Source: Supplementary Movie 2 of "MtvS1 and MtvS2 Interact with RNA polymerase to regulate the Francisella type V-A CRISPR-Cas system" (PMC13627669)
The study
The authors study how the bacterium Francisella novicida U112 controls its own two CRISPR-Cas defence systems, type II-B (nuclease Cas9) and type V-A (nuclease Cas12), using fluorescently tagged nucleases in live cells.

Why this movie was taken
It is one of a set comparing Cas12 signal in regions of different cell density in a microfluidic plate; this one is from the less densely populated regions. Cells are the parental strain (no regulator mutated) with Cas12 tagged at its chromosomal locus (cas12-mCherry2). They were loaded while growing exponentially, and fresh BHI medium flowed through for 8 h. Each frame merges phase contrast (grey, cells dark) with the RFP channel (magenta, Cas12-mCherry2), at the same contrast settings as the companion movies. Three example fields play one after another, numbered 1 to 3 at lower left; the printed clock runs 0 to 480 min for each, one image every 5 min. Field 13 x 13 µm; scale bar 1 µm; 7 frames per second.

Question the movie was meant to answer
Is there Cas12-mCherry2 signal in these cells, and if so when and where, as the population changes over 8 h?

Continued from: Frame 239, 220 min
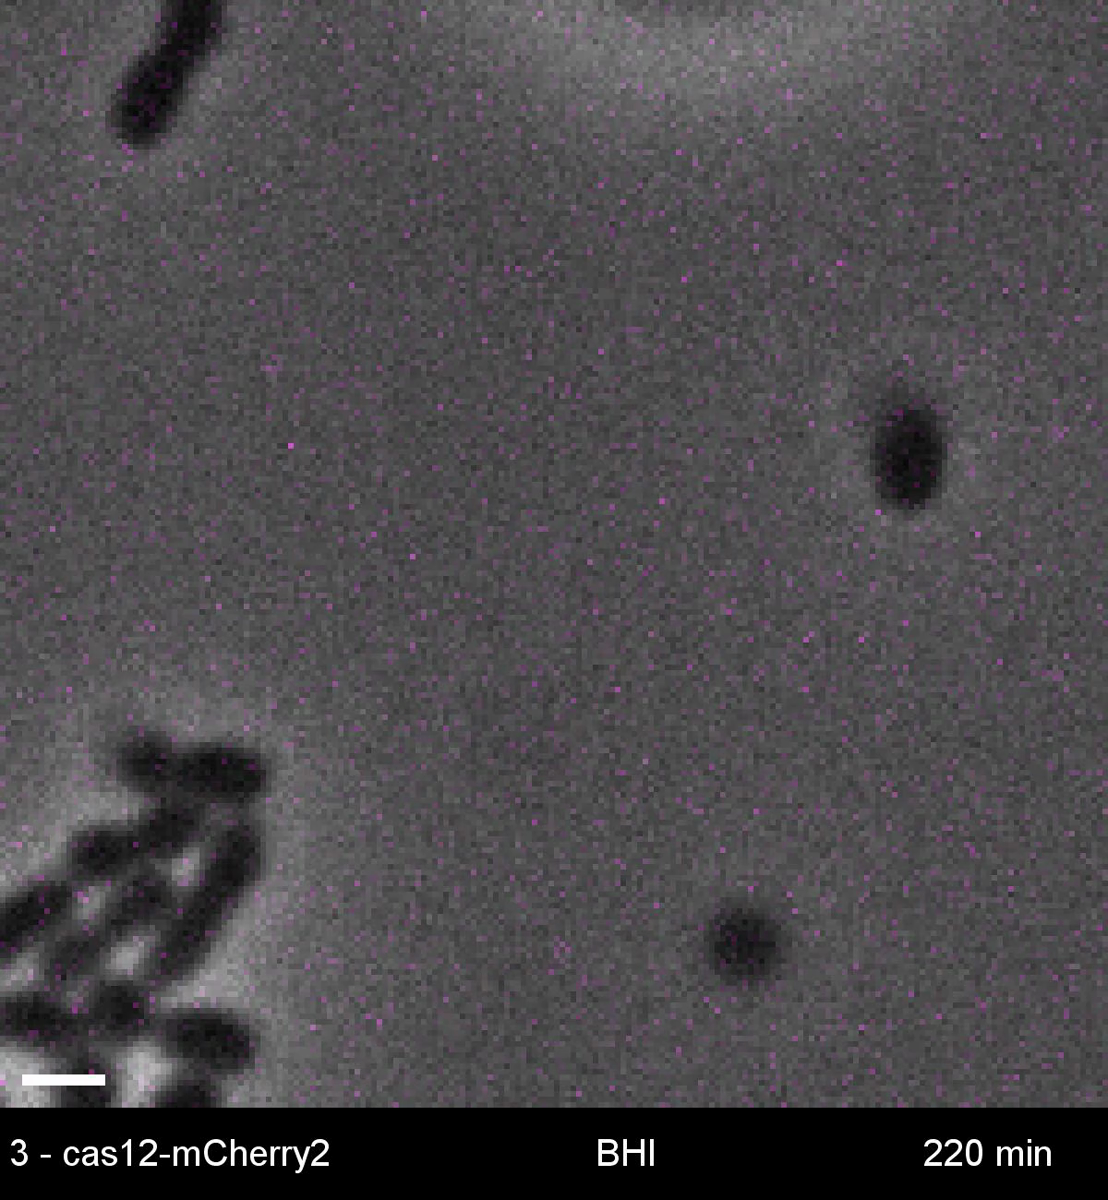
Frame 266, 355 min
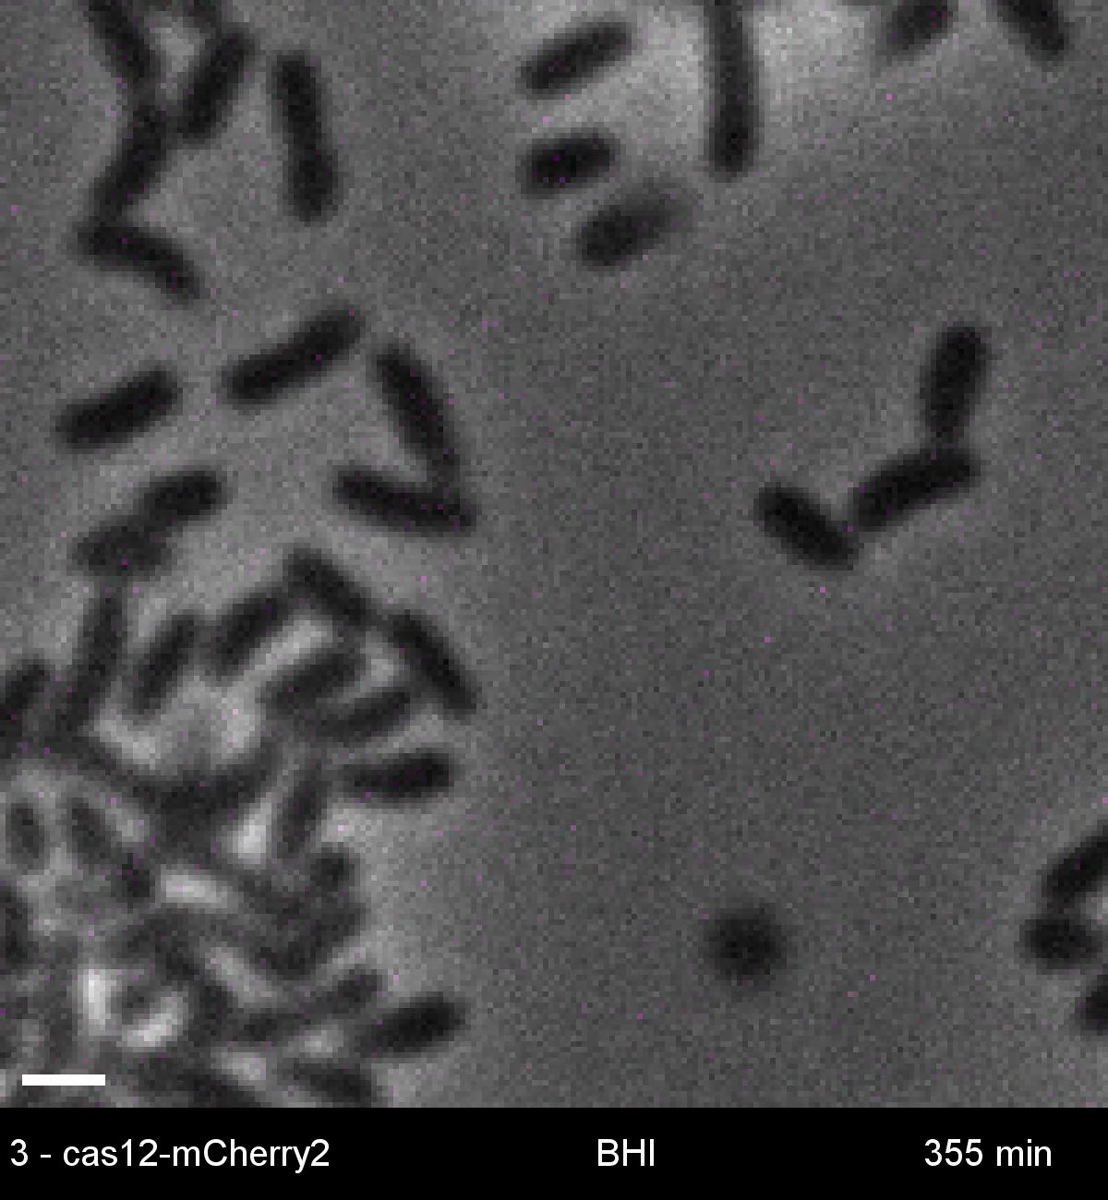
The third population stays in fast growth and spreads by both division and settlement, with no visible Cas12 pool. The founder colony expands from roughly a dozen visible rods to about forty, and its chains buckle around a gap that growing rods partly fill by 355 min.

A rod in the clearing again shows how attached cells may seed new ones: its blurred far end is still present at 255 min but gone by 260 min, probably because a distal daughter detached. The remaining cell lengthens from about 1.2 to 2.0 µm by 310 min and divides by 330 min, so doubling is still near an hour. Another arrival, present by 250 min, divides into a hinged pair, while nearby blurred cells sharpen into rods as they probably tip flat.

The round cell remains almost unchanged through nearly six hours, making arrest more likely than growth end-on. Cas12-mCherry2 traces neither it nor the growing cells, and specks become rarer. Much of this field is still open, so later signal here would weaken uniform crowding as the trigger.

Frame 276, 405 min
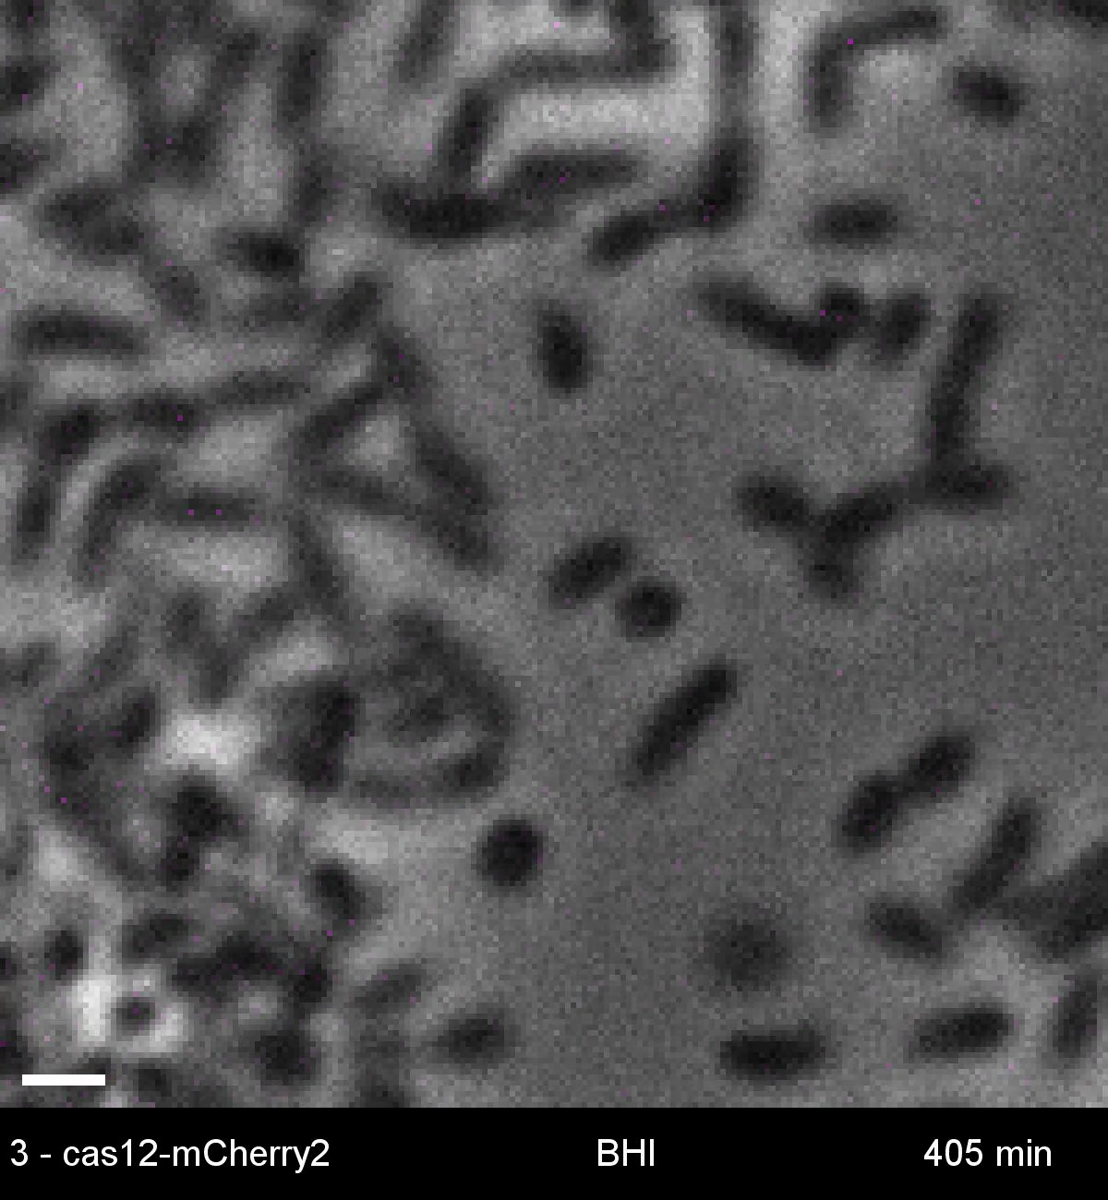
The third population's growth slows sharply while settlers fill the clearing, and Cas12 is still not detectable. In the three-cell chain, the middle and lower-left rods have both divided by 390 min and their daughters hinge into a branched cluster. But the upper rod lengthens only from about 1.4 to 2.0 µm in 50 min, a doubling time over an hour and a half, and separate rods in general go from doubling in less than an hour to barely lengthening after 380 min. This happens although much open ground remains and medium is meant to keep flowing, so lack of space is unlikely to be the cause; depletion or accumulated products shared across the device are possible. Short rods and two new round cells appear in bare areas within a step or two, so the population now rises mainly by arrival. One settled rod pivots in place, so it is only loosely anchored.

The original round cell looks paler from about 375 min, but sharp rods nearby lose a similar amount of contrast, so a focus shift or lifting explains this at least as well as loss of contents.

Cas12-mCherry2 specks are slightly commoner over cells than over medium, as they have been since 310 min, and none traces a cell body. Growth has thus slowed before any nuclease pool is visible.

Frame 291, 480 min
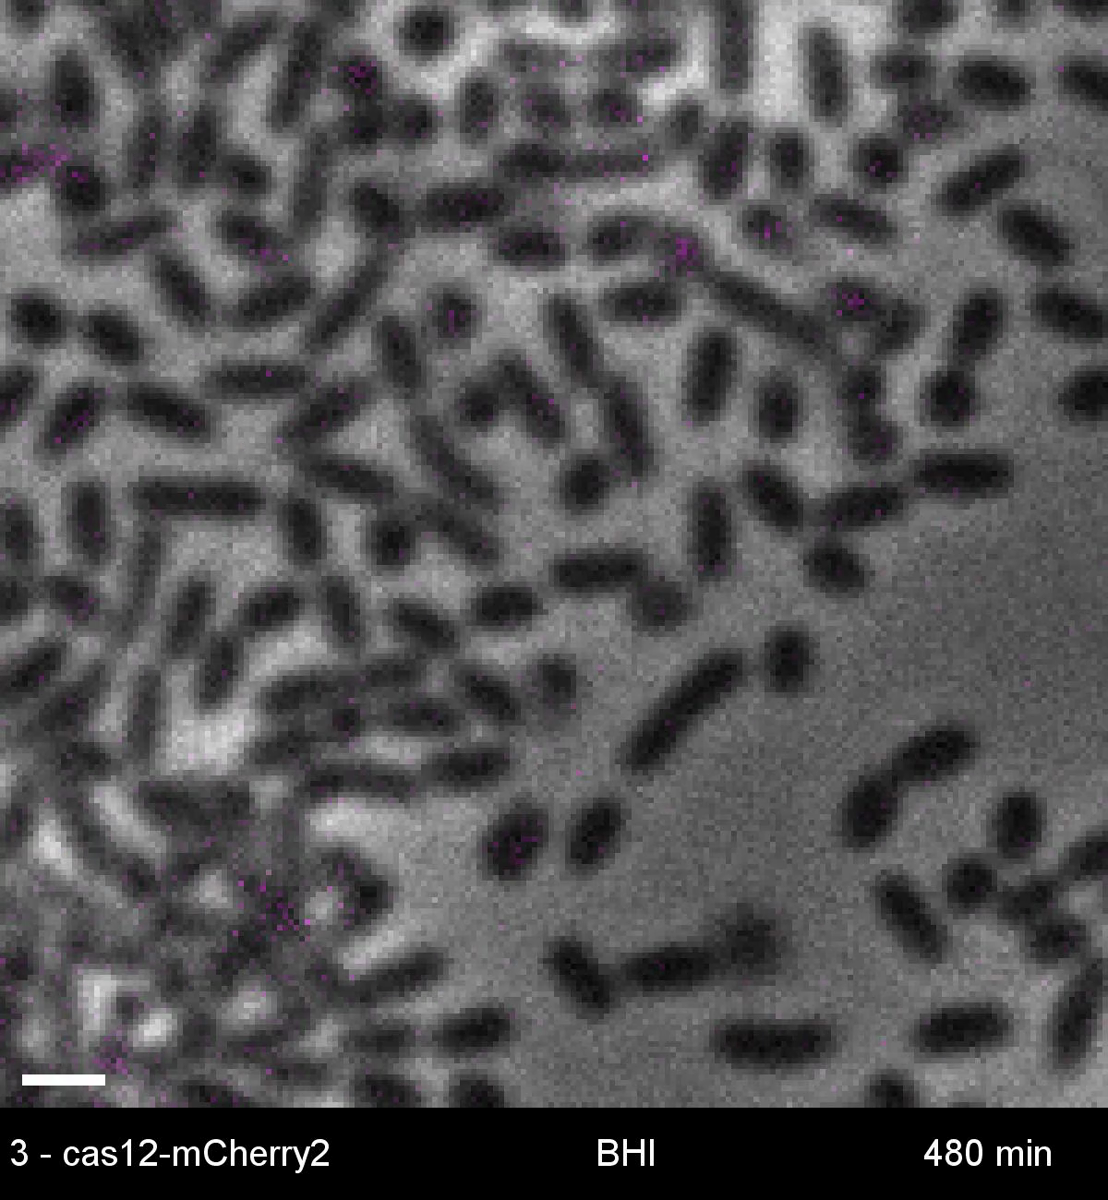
With growth nearly stopped, Cas12 becomes visible in a minority of cells, as in fields 1 and 2. One isolated rod lengthens only from about 1.6 to 1.9 µm in 75 min and most others change less, so weaker dilution probably helps Cas12 accumulate. Settlement, more than division, now fills the upper clearing, mostly with short rods, and rods look sharp again by 480 min.

Cas12-mCherry2 marks a round cell beside a long rod from 420 min and stays with it. A cell at the left margin and the stacked lower-left patch follow. Another cell settles at the long rod's other end by 435 min, already glowing. Because mCherry2 needs time to mature, that cell probably made its Cas12 elsewhere, so its present neighbours cannot be the trigger.

The first persistent marks fall near 405–420 min in all three fields and follow a growth stall they also share, which favours a device-wide change over local contact. Yet the open corner has no marked cell at all, while the packed and newly settled areas do, so density or arrival from denser sites probably contributes too.

The original round cell never shows signal. A rod has settled against it by 415 min, and its contrast recovers by 480 min along with that of the rods, so its earlier paling was probably optical rather than loss of contents.

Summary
*Francisella novicida* accumulates Cas12 when synthesis outpaces dilution by growth and any degradation. Tagging the native locus lets mCherry2 report that balance. In all three fields, one or two isolated cells in flowing BHI began without detectable Cas12. The founder rods split by about 30 min and doubled roughly hourly or slightly faster, and their daughters hinged at new poles into chains, then patches. Cells from elsewhere also settled, from about 205–220 min, and increasingly after 310–380 min. Colonies merged and layered in field 1 by 380 min, field 2 kept a loosely packed clearing and field 3 some open ground. During fast growth no cell showed a visible nuclease pool. Elongation of separate rods then slowed from about 340–360 min and had nearly stopped by 380–405 min in all three fields. Faint Cas12-mCherry2 began to recur in particular cells afterwards, at about 405–420 min, reaching a scattered minority by 480 min. Weaker dilution probably helped; increased synthesis, prompted by depletion, a diffusible cue or time in the device, is also likely. mCherry2 maturation means synthesis began before the visible onset.

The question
There is signal, but it is weak, late and confined to a minority. Cas12-mCherry2 is undetectable at 0 min and through rapid growth, and still at 380 min in field 1, 370 min in field 2 and 405 min in field 3. It recurs in individual cells from about 405–420 min and is clearest at 480 min, when it marks scattered rods, round cells and packed or stacked patches, but no cell in field 3's open corner. It fills cell bodies without convincing subcellular foci. Location is only partly answered, because the signal is close to noise and stacking can sum it. This movie alone cannot separate density from elapsed time or slowing growth. In the companion movie of denser regions the signal rises from about 350–370 min in the two densest fields and ends roughly 8 to 40 times stronger per field, so sparse regions are nearly dark by comparison and density matters for the amount. Part of that difference is simply more, stacked cells. The mtvS1 mutant stays dark even when dense, so crowding or layering alone does not produce the signal, though its displayed background is also lower.

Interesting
First, growth stalls before Cas12 appears, at nearly the same time in fields with different cover and although medium is meant to flow. A shared change such as depletion or accumulated products may trigger both. A companion movie supports this link: spent medium stops growth, rounds the rods and switches on Cas12. I am fairly sure of the order, less of the cause. Raising the flow rate, or adding nutrients to spent medium, would separate depletion from a secreted cue.

Second, neighbouring cells differ in Cas12 although they share nearly the same medium. This could reflect noisy expression or different growth histories, leaving only some cells well armed; in spent medium, too, cells side by side differ. I am moderately sure of the patchiness, less of its cause. Lineage tracking with a constitutive second reporter and an untagged control would test it.

Third, some marked cells in sparse ground may be immigrants. Anchored cells seem to shed distal daughters: a field 2 rod lost its out-of-focus end between 335 and 340 min. One settler in field 3 arrived already glowing by 435 min, and a marked cell appeared at field 1's edge at 440 min, whereas other settlers arrived dark or faint and brightened in place. Arrivals' origins are unseen, so confidence is modest. Mixing differently labelled strains and imaging in 3D would trace them.

